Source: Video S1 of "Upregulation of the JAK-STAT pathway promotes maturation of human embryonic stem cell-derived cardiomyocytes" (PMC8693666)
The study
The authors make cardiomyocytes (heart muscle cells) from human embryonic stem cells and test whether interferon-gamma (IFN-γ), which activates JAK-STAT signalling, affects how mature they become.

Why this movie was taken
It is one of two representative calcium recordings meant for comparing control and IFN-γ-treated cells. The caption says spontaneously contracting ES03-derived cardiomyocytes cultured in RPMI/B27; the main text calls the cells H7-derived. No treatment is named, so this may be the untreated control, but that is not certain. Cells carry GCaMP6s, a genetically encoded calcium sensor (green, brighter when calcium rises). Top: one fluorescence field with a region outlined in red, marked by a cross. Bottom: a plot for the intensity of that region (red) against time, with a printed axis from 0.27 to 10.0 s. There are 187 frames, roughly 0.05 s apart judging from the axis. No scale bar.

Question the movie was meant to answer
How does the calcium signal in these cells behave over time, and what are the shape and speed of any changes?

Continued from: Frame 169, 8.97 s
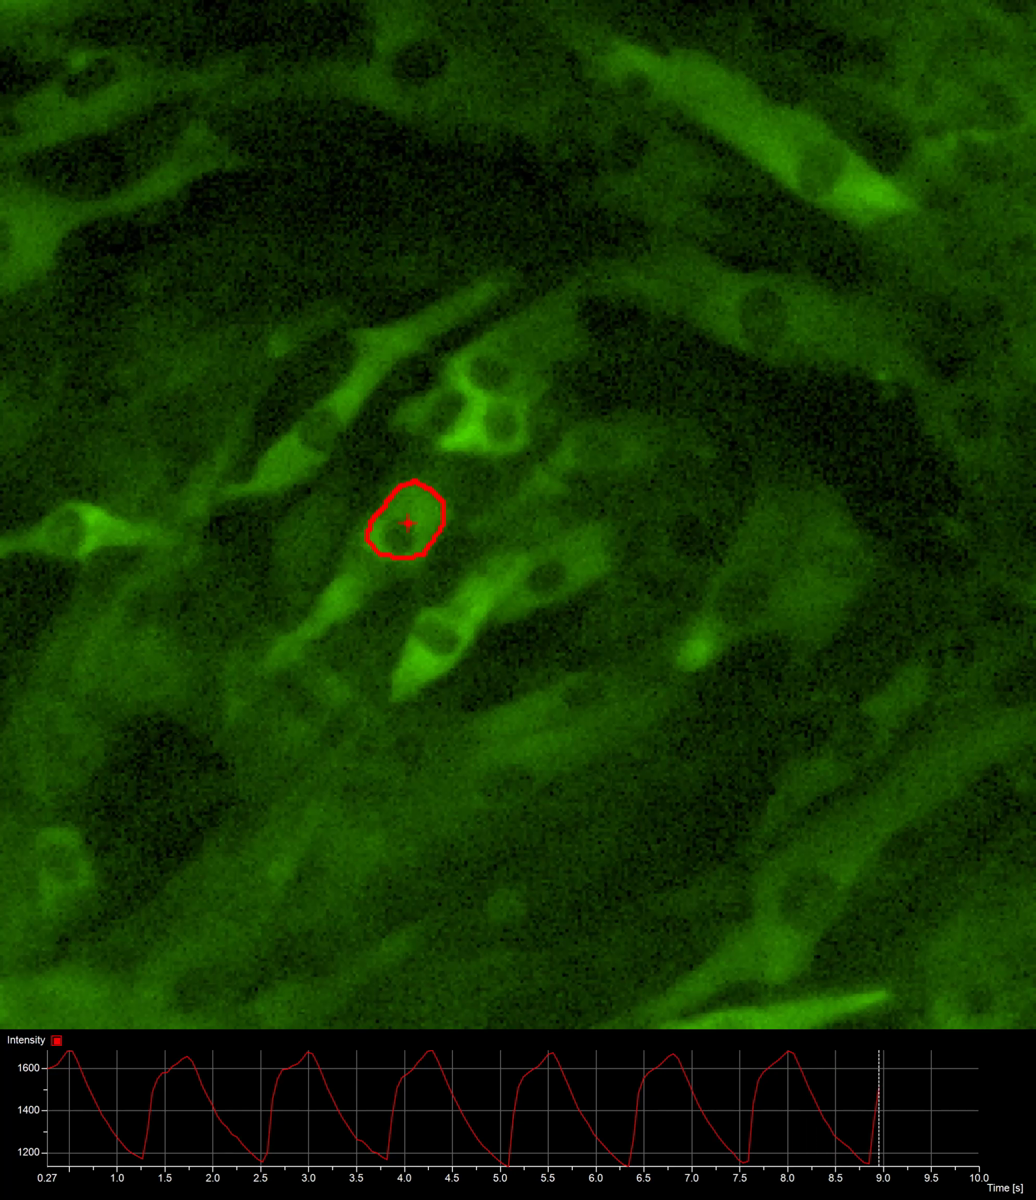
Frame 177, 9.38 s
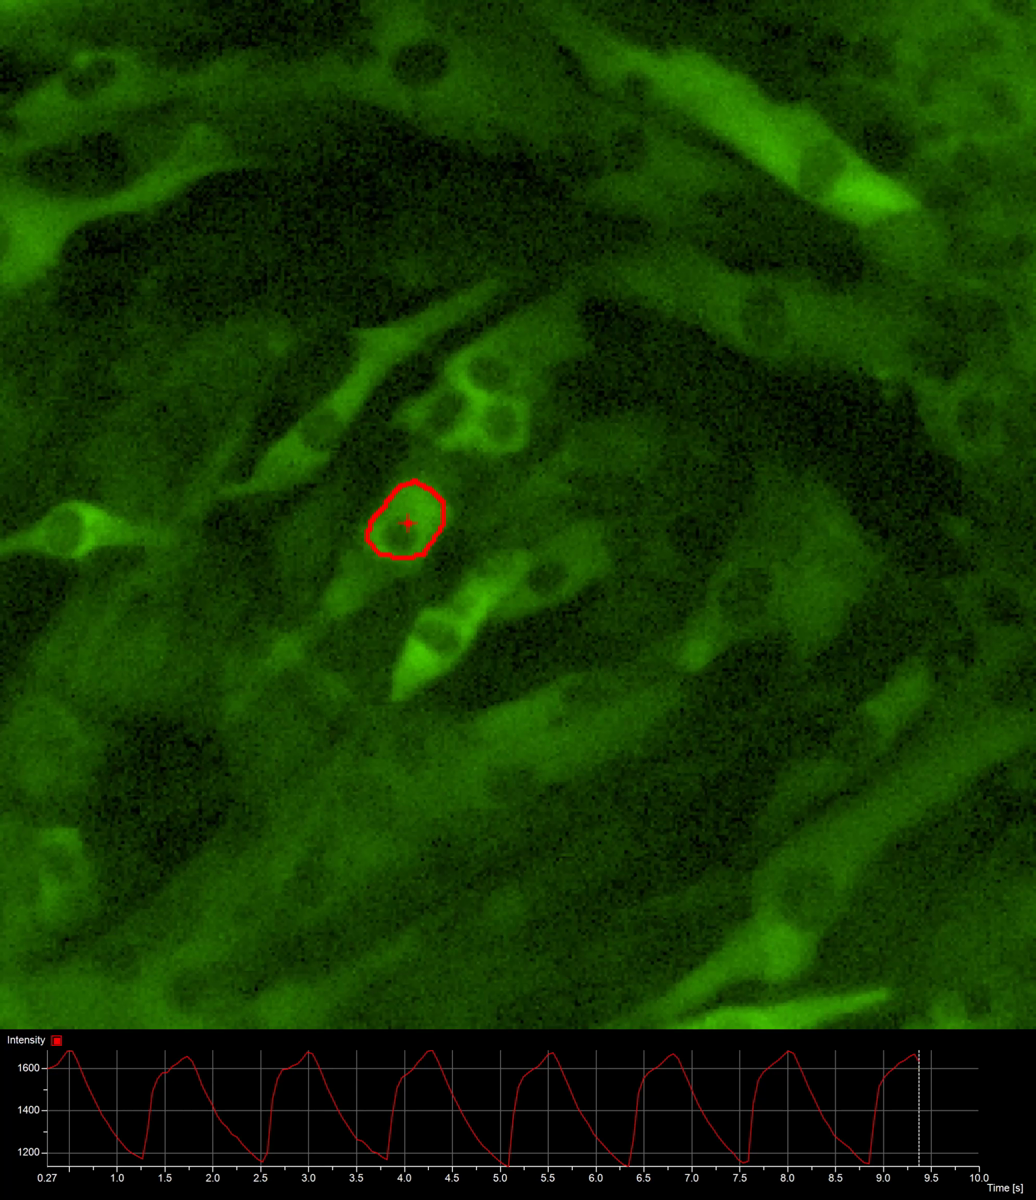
The cells carry their eighth beat to its crest, and the outlined cell is just beginning to clear calcium. Its GCaMP6s signal slows near 1560 by about 9.05 s, creeps to roughly 1670 near 9.32 s, then dips slightly. The eight crests average 1.26 s apart, with nearly equal heights, so the pacemaker and the calcium released per beat have stayed steady throughout.

During the creep, the cytosol beside the outlined cell's nucleus brightens while the nucleus stays comparatively dark and in place, so a late cytosolic calcium rise, seen through a slow sensor, is the likelier source than cytosol moving into the outline. The apparent process meanwhile dims, through faster local clearance or a shift out of focus. The nearby cluster loses its brightest patch, while the large spindle-shaped cell brightens further. These opposite late changes repeat earlier beats, so crest timing in a single region cannot stand for the whole layer.

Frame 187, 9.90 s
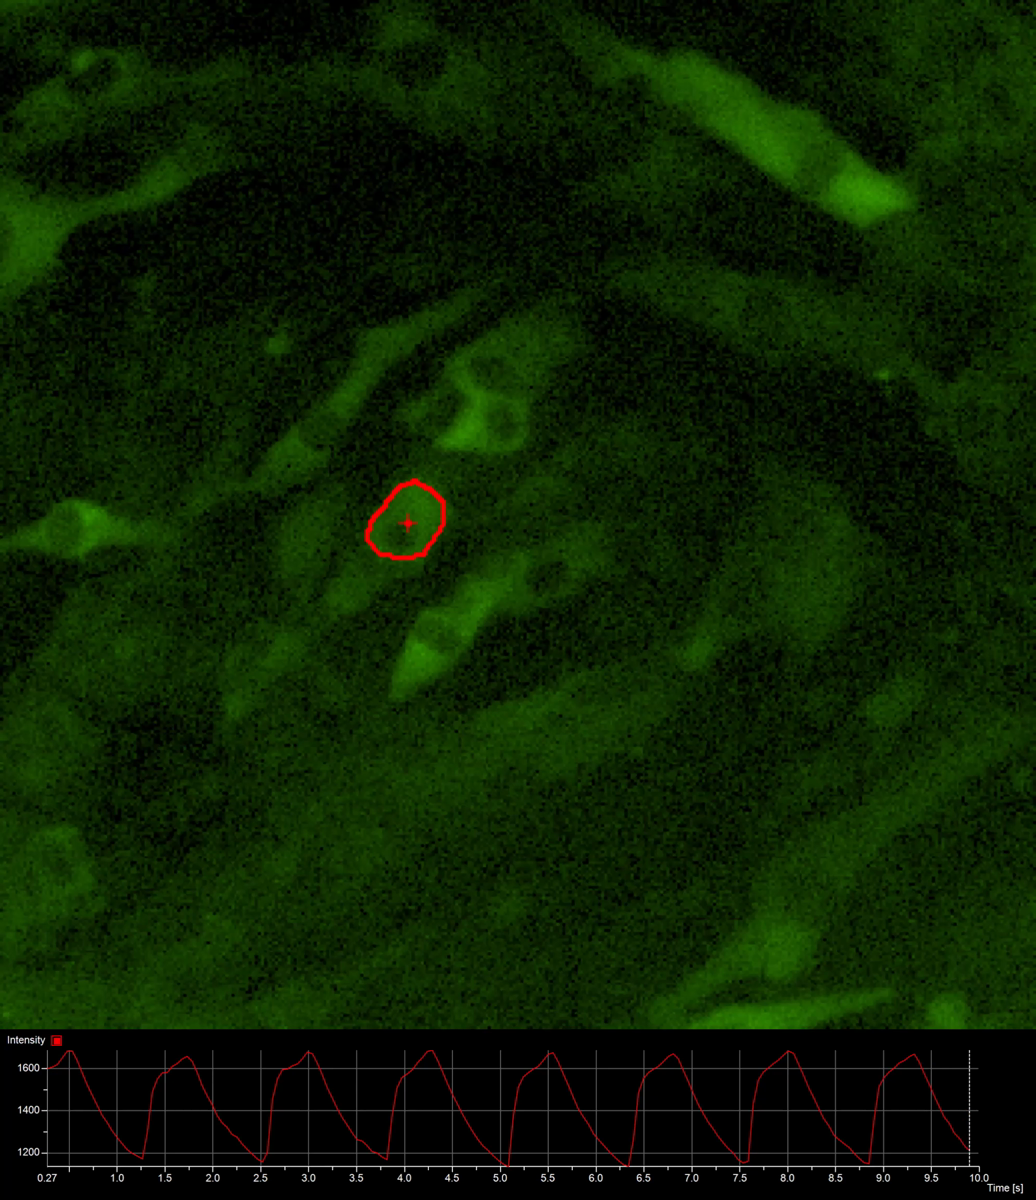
The cells clear the calcium of their eighth beat and are most of the way through relaxation. In the outlined region, GCaMP6s turns over near 1670 at 9.32 s and falls smoothly to about 1210, reaching halfway after roughly 0.28 s, as in earlier beats. The next upstroke would be due near 10.1 s, so its absence here is not a pause. Seven recorded upstrokes average 1.26 s apart, and removal, probably led by SERCA, shows no progressive slowing.

In the last 0.1 s the cluster patch beside the region brightens by over a quarter while the layer keeps dimming, well before the next beat is due. It did so before earlier beats too, so this is probably another local release from a favoured site. The flat cells dim steadily until most nuclei disappear, while the branched cell keeps a brighter junction, perhaps because it is thicker there. The large spindle-shaped cell's end turns blunt, again linking relaxation to slight movement or refocusing. The transient is thus a steep rise, a slow crest and a longer decay, but the slow sensor means that this shape alone cannot establish maturity or an IFN-γ effect.

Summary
These stem-cell-derived cardiomyocytes beat spontaneously as a coupled layer, cycling cytosolic calcium about 47 to 48 times per minute. Eight calcium transients appear. The first was already high at 0.27 s, and seven upstrokes follow from about 1.27 to 8.85 s, averaging 1.26 s apart. In the outlined region, GCaMP6s rises from about 1140–1175 to 1655–1690 on each beat, with no lasting trend.

In cardiomyocytes generally, L-type entry triggers sarcoplasmic reticulum release, then SERCA and the sodium-calcium exchanger remove the calcium. The repeatable height and fall fit balanced entry, release and removal, although none of these proteins was measured. Cells across the layer brighten within a frame or two of each other, consistent with gap-junction coupling. Between several beats, small patches of neighbouring cells brighten on their own, probably local calcium release from the store. Cells shift slightly with each beat, but the outlined cell's nucleus stays in place, so movement adds little to its trace. The last beat is still clearing at 9.90 s, before the next is due.

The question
The calcium signal oscillates regularly. Each transient rises steeply, mostly within 0.1–0.2 s, creeps to a crest about 0.45 s after onset, then falls over about 0.8 s, reaching halfway in roughly 0.3 s. No beat is missed and the outlined trace has no secondary peak. The movie answers this clearly for rhythm and repeatability: the trace at 9.90 s holds all eight crests, 7.73 s shows an upstroke, 5.60 s a crest and 3.48 s a decay. It answers only partly for true calcium kinetics: GCaMP6s itself loses calcium with a half-time near 0.35 s in vitro at 37 °C (PMC5138832), so the sensor may set much of the decay, and no clear rest appears. Without a named treatment or comparison, it cannot show an IFN-γ effect.

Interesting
1. Local brightenings precede the upstroke before several beats. A cluster patch brightens near 2.35, 5.1, 6.3 and 9.85 s, its upper limb near 2.45, 3.8 and 7.5 s, and a broad cell's tip near 4.95 and 7.6 s. They are abrupt and irregular, and after the stronger ones the same spot reaches a lower early crest, as expected of a partly emptied store or refractory channels. Local release is likely; whether it helps pace the beat is unknown, since the eighth beat came on time without one. Sparks are known in such cells (PMC3567046). Faster confocal imaging with ryanodine, or blebbistatin to stop motion, would test this.

2. Apparent peak times differ between cells that fire together. The outlined cell, the large spindle-shaped cell and many flat cells climb late, while the cluster usually peaks early and the thin process fades early. The difference is fairly certain, its cause is not: calcium handling, sensor load or focus. A calcium-insensitive reference fluorophore would help.

3. Calcium scarcely levels off before the next upstroke, and troughs vary slightly. Clearance may be incomplete at this rate, or sensor unbinding may be limiting. My confidence is low. Slowing or pausing the beat, a faster dye, and caffeine or SERCA block would test resting calcium, store load and removal.

